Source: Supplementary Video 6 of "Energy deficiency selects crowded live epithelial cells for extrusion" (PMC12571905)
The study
The authors use cultured monolayers of MDCKII cells (a dog kidney epithelial line) and mouse lung slices to ask what singles out a particular live cell in a crowded epithelium for extrusion, the process in which a cell is squeezed out of the layer by itself and its neighbours. They test ion channels, cell volume, membrane potential and energy.

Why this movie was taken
It is part of the experiments following membrane potential in cells of a mature monolayer during normal turnover. Grey is phase contrast; the authors use brightness at cell borders as a readout of changes in cell size. Green is DiBAC4(3), a dye that becomes brighter when the plasma membrane depolarizes. No inhibitor is mentioned for this movie. It is a single merged panel, one frame every 10 s, with a printed clock in min:s running from 00:00 to 53:30. No scale bar is given.

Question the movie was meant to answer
Does membrane potential change in cells of the monolayer, in which cells, and when relative to any change in cell shape or any extrusion?

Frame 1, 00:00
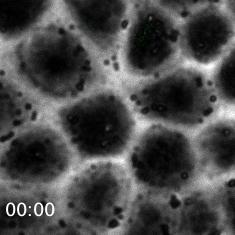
This is a confluent sheet of MDCKII kidney cells, packed as rounded polygons and, as is typical of mature monolayers, presumably sealed by tight junctions and coupled mechanically through adherens junctions and actomyosin. In such cells, the Na⁺/K⁺-ATPase spends ATP to maintain ion gradients, and K⁺ leak keeps the cell interior negative. That voltage also governs ion and water movement, so losing it could alter cell volume. During normal turnover, crowded epithelia remove some live cells by extrusion, in which the cell and its neighbours contract to squeeze it out while the barrier stays closed. The experiment asks whether a cell depolarizes before it shrinks or leaves. DiBAC4(3) is an anion largely kept out by a negative interior; depolarization lets more enter and fluoresce on intracellular proteins and membranes, so its signal may lag the voltage change.

At the start the sheet is intact, with every cell in place and none rounding up or being squeezed out. DiBAC4(3) is almost undetectable, consistent with most cells being polarized. Only the cell above and to the right of the central one carries a few faint specks, too weak to separate from noise or slight early dye uptake. Bright borders already surround many cells, so they serve only as a baseline: shrinkage must be judged by change. The small dark granules are probably vesicles or lipid droplets.

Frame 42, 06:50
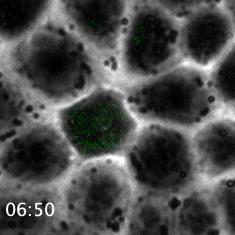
The central cell is depolarizing while most of its neighbours hold their voltage. DiBAC4(3) is barely detectable in it at about 03:20, is discernible by 04:30 and fills much of the cell by 05:40, remaining through 06:50. The patchy signal in two cells above only flickers, so it is not yet a comparable response.

The same cell's borders begin to sharpen around 04:30 and become a crisp bright rim by 06:50, with straighter sides and more angular corners. By the authors' readout, this suggests that water loss and shrinkage are starting, although its outline has hardly narrowed. Dye onset appears slightly earlier than, or overlaps with, the border change; because DiBAC4(3) lags, the voltage probably fell first.

Na⁺ entry outpacing an energy-limited Na⁺/K⁺-ATPase could depolarize the cell. Depolarization could then open voltage-gated K⁺ channels, with K⁺ and Cl⁻ loss drawing water out. Early membrane damage could also admit dye, but the cell remains intact in the sheet, with no extrusion.

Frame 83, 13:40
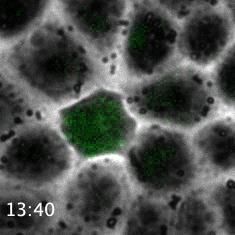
The central cell stays depolarized, and its DiBAC4(3) signal keeps climbing, modestly until about 10:20 and more steeply through 13:40. A rise sustained for minutes is not a brief voltage spike. Either the voltage is still falling because the Na⁺/K⁺-ATPase cannot restore the gradients, or the slow dye is still accumulating toward a voltage already lost. The gradual filling argues against sudden rupture, though not against a slow leak.

The cell's shape has not kept pace: its rim stays bright and its corners angular, but its outline barely narrows and neighbours do not close in. Any shrinkage is therefore modest or mainly in height, so lateral compaction does not explain the brighter dye.

The signal stops sharply at its borders, suggesting little electrical sharing with neighbours. The cell above and to the right now holds a weak one-sided patch, more persistent than the flicker described earlier; faint signal in two right-hand neighbours remains inconclusive. No cell is extruding.

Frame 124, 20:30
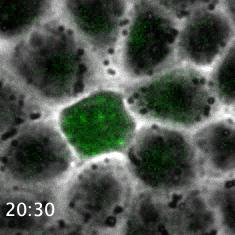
The central cell stays depolarized and keeps taking up DiBAC4(3) until about 18:00, then begins to level off, with no sign of recovery about 16 minutes after the dye became discernible. The signal also reaches the upper and right margins that were dim at 13:40. The slowing suggests that the dye is approaching equilibrium with a voltage already lost, although a slowing further fall in voltage would look similar. The fine bright spots inside the cell cannot be assigned to organelles, because video compression imposes a regular pattern on this faint signal.

The cell keeps its bright rim and nearly the same outline, with its right corner perhaps slightly blunter. Voltage loss therefore persists without lateral shrinkage, and neighbours have not closed in, so extrusion has not begun.

Faint signal in most neighbours rises and falls together, so it looks like imaging flicker rather than spreading depolarization. The upper right neighbour is different: beneath the flicker its signal climbs slowly, from barely above the other neighbours at 12:00 to clearly above them by 20:30, so it may be starting a weak, gradual depolarization. The lower right neighbour is also a little brighter than the rest, but less steadily.

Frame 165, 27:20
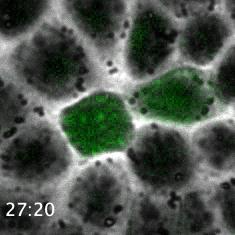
A second cell, the upper right neighbour of the central one, is now clearly depolarizing. Beneath the flicker it shares with the rest of the sheet, its faint DiBAC4(3) signal had been creeping upward for more than ten minutes. It then climbs steeply from about 25:00, more than doubling by 27:00, and fills most of the cell by 27:20. Its lower border begins to brighten at about 25:20-26:40, and its upper and lower edges look crisper at 27:20 with little narrowing. The weak dye rise therefore precedes the border change by many minutes, and the steep rise overlaps its start. This repeats and strengthens the order seen in the central cell, and suggests that partial voltage loss can build slowly before a faster collapse.

The central cell stays depolarized on a plateau, which suggests that voltage and dye are near a new steady state.

The lower right neighbour's small excess signal fades back toward the level of the other cells, so its change was transient. Other cells touching the central one remain dim, arguing against simple electrical spread. The second cell may share local crowding or low energy, or respond to its neighbour; adjacency cannot distinguish these. Neither cell is being extruded.

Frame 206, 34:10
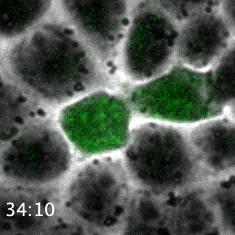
The second cell, the upper right neighbour of the central one, is following the same sequence: voltage loss first, then signs of volume loss. DiBAC4(3) already filled most of it at 27:20 and climbs to a plateau by about 29:00. Its lower border brightens steeply until about 30:00, most strongly where it meets the central cell and their shared lower neighbour, and the bright border persists. Over the same few minutes dye spreads into its pale margins, especially to the right, and many of its dark marginal granules fade from view. Its lower edge draws in only slightly. Water loss would therefore be mainly from height, with K⁺ and Cl⁻ efflux the probable driver. Repetition in two cells strengthens the order, although it does not prove cause.

The central cell remains depolarized near its dye plateau, but from about 28:00 it starts to narrow: its right and lower sides draw in, and its area falls by roughly 8% by 34:10. This is its first lateral shrinkage, more than 20 minutes after dye entry. Slight concentration of dye could contribute to any late brightening.

Other touching neighbours stay dim, so depolarization remains confined to two cells. Neither cell is rounding up or being squeezed out, so sustained voltage loss does not lead immediately to extrusion.

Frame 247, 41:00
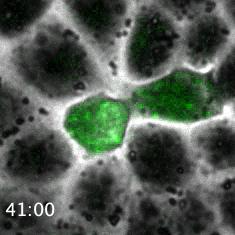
The central cell is moving from quiet depolarization into shape change, probably the earliest step of extrusion. It keeps narrowing as its left and lower sides draw inward, and by 41:00 it covers about 17% less area than before it began to shrink. From about 34:00 its interior also becomes gradually phase-brighter, mainly in the right half, and most steeply after 39:00. The cell is therefore probably thickening or doming there, a change that grows over several minutes rather than starting suddenly.

DiBAC4(3) leaves its plateau over the same period and rises by about 40%, more than the loss of area alone would concentrate it. A taller or denser cytoplasm could account for this, and further voltage loss or dye entry remains possible; because dye and shape change together here, the dye cannot separate them. Actomyosin contraction in the cell or its neighbours could drive the narrowing, with continuing water loss contributing, but neither is labelled.

The second cell stays depolarized behind its bright lower border, with steady outline and only a slight further dye rise. Other neighbours remain dim. The central cell began depolarizing over 30 minutes earlier, so voltage loss long precedes this change; the cell is still in the sheet and not yet extruded.

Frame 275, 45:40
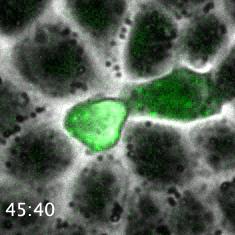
The central cell is now rounding up and probably starting to be extruded, about 40 minutes after it depolarized. Its bright, raised-looking region spreads from the right half across most of the cell, while a thin dark edge sharpens along its upper and right sides. In phase contrast this fits a thickening or doming cell, supporting the earlier suggestion. The right and lower right sides draw inward mainly between 41:00 and 43:20, then the lower left follows, and the polygon becomes a smaller, smoother, rounded triangle about a quarter smaller than before shrinkage.

Actomyosin contraction in this cell and its neighbours probably drives the change, perhaps with further water loss. The lower right neighbour's pale margin lies against the retreating edge, so the sheet shows no gap. The cell looks much brighter, but most of that gain is phase brightness: DiBAC4(3) itself levels off at about 42:00. Rounding thus proceeds without clear evidence of further voltage loss.

The second cell remains depolarized with nearly the same outline and a bright lower border, so it has not begun rounding. The other neighbours show only faint flicker. The central cell is still in the layer, so extrusion is not complete.

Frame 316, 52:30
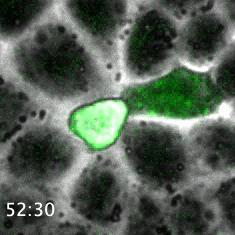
The central cell is advancing through rounding and early extrusion, nearly 50 minutes after its depolarization began, but it has not left the sheet. Its left side, the last flatter part, gradually becomes phase-bright, and its left edge draws inward, mainly after 49:00. A dark contour now surrounds nearly the whole cell, as expected if it has thickened or domed with steeper sides. It now covers about 30% less area than before shrinkage.

The right edge holds while the left and upper edges retreat, so narrowing is uneven, perhaps because contraction or adhesion differs around the cell. Pale neighbour margins stay against the moving edge with no visible gap, consistent with a maintained barrier. The cell shows no blebs or fragments, but this says little about apoptosis: a caspase-3-positive MDCKII cell in a companion movie of the study also narrows, brightens and gains a dark contour without fragmenting. More telling is that the study reports no border lightening before apoptotic extrusion, whereas this cell's borders lightened long before it rounded. Its brightest parts now saturate the display, so a further change in DiBAC4(3) cannot be read.

The second cell, depolarized for about 25 minutes, keeps its shape and bright lower border; other neighbours remain dim. Sustained depolarization therefore precedes rounding by a long delay, and the second cell's fate remains open.

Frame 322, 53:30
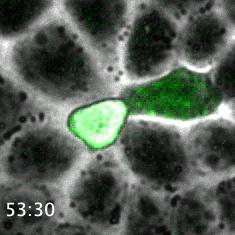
The central cell ends the movie rounded and still seated in the sheet, its outline almost unchanged over this last minute while its interior becomes still more phase-bright. Its dark contour is unbroken and its neighbours' pale margins stay pressed against it, so the barrier looks intact and extrusion is under way but not finished. Thickening continues after narrowing has slowed, so rounding is a slow process rather than a single rapid squeeze. Saturated brightness prevents a reading of its final voltage, but nothing suggests recovery.

The second cell also holds steady: DiBAC4(3) fills it without recovery, and its lower border remains bright. It has lost voltage, and probably some water, but shows no doming, so whether it will be extruded is unknown. Other neighbours stay dim.

Depolarization was thus selective and sustained. In both cells it slightly preceded or overlapped border brightening, and in the central one it preceded rounding by more than 30 minutes. This fits voltage loss driving ion and water efflux, then actomyosin-driven expulsion, but two cells without inhibitors show order, not cause.

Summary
MDCKII cells normally hold a negative interior using Na⁺/K⁺-ATPase gradients and K⁺ leak, and remove surplus cells by extrusion. Here, a confluent sheet begins with almost no DiBAC4(3) signal. The central cell depolarizes first: dye is discernible by 04:30, climbs through 13:40 and levels off from about 18:00. Its borders sharpen from about 04:30 and are crisp by 06:50, suggesting early water loss, while its outline hardly narrows. Its upper right neighbour gains dye slowly from about 13:00 and steeply from 25:00, with border brightening from about 25:20 to 30:00.

The central cell starts narrowing at about 28:00, brightens in phase as it domes from about 34:00, and is rounding by 45:40. By 53:30 its projected area is roughly a third smaller, yet it remains seated in the sheet with neighbours pressed against it. The second cell stays depolarized without rounding. An energy shortage followed by K⁺ and Cl⁻ efflux, water loss and actomyosin contraction would probably explain this sequence, but none was measured. Crowded cells targeted for extrusion are reported to have proportionally less ATP (PMC13621968).

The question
The movie answers this partly. Membrane potential clearly changes, selectively: two adjacent cells depolarize and do not recover, while other neighbours stay dim (13:40, 34:10, 53:30). In the central cell, dye entry precedes border brightening by a minute at most or overlaps it. In the second cell, a weak rise leads by more than ten minutes, and the steep rise overlaps the border change. Dye lag makes an earlier voltage change likely. Depolarization clearly precedes narrowing, by more than 20 minutes, and doming and rounding, by about 30-40 minutes, in the central cell (04:30 versus 28:00 and 34:00-45:40). A similar delay, about 40 minutes by its clock, separates border lightening from rounding in the study's phase-only companion movie. Dye rises again during early doming (34:00-42:00) and then levels off while phase brightness keeps climbing; later saturation hides it. That late rise need not mean further voltage loss. No cell leaves the sheet, so timing relative to completed extrusion is missing, and without perturbation causation remains untested.

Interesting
1. In both depolarized cells, dark granules fade from view as the borders sharpen (about 05:00-07:00 in the central cell, mainly 28:00-31:00 in the second), while dim neighbours keep theirs. Flattening of the cell may simply change their contrast or focus; loss of vesicles is also possible, and lysosomal exocytosis is proposed for starvation-induced extrusion in MDCK cells (PMC13621968). I am fairly sure of the coincidence in time, but unsure of the cause. Lysosome and lipid droplet markers with z-stacks would tell.

2. The second cell touches the first and depolarizes steeply about 20 minutes later, after a weak rise that began within about 10 minutes. A local signal, shared crowding or chance could explain this; confidence is low with one pair. Spatial statistics across many fields, or depolarizing one cell optogenetically while imaging its neighbours, would test it.

3. The central cell's bright rim gives way to a dark contour as it rounds, while the second cell keeps its bright border. Water loss and doming may be separable stages, with contraction as a second trigger. I am moderately confident of two stages, less of their cause. Volume imaging with a myosin reporter, then ROCK inhibition after depolarization, would test this.

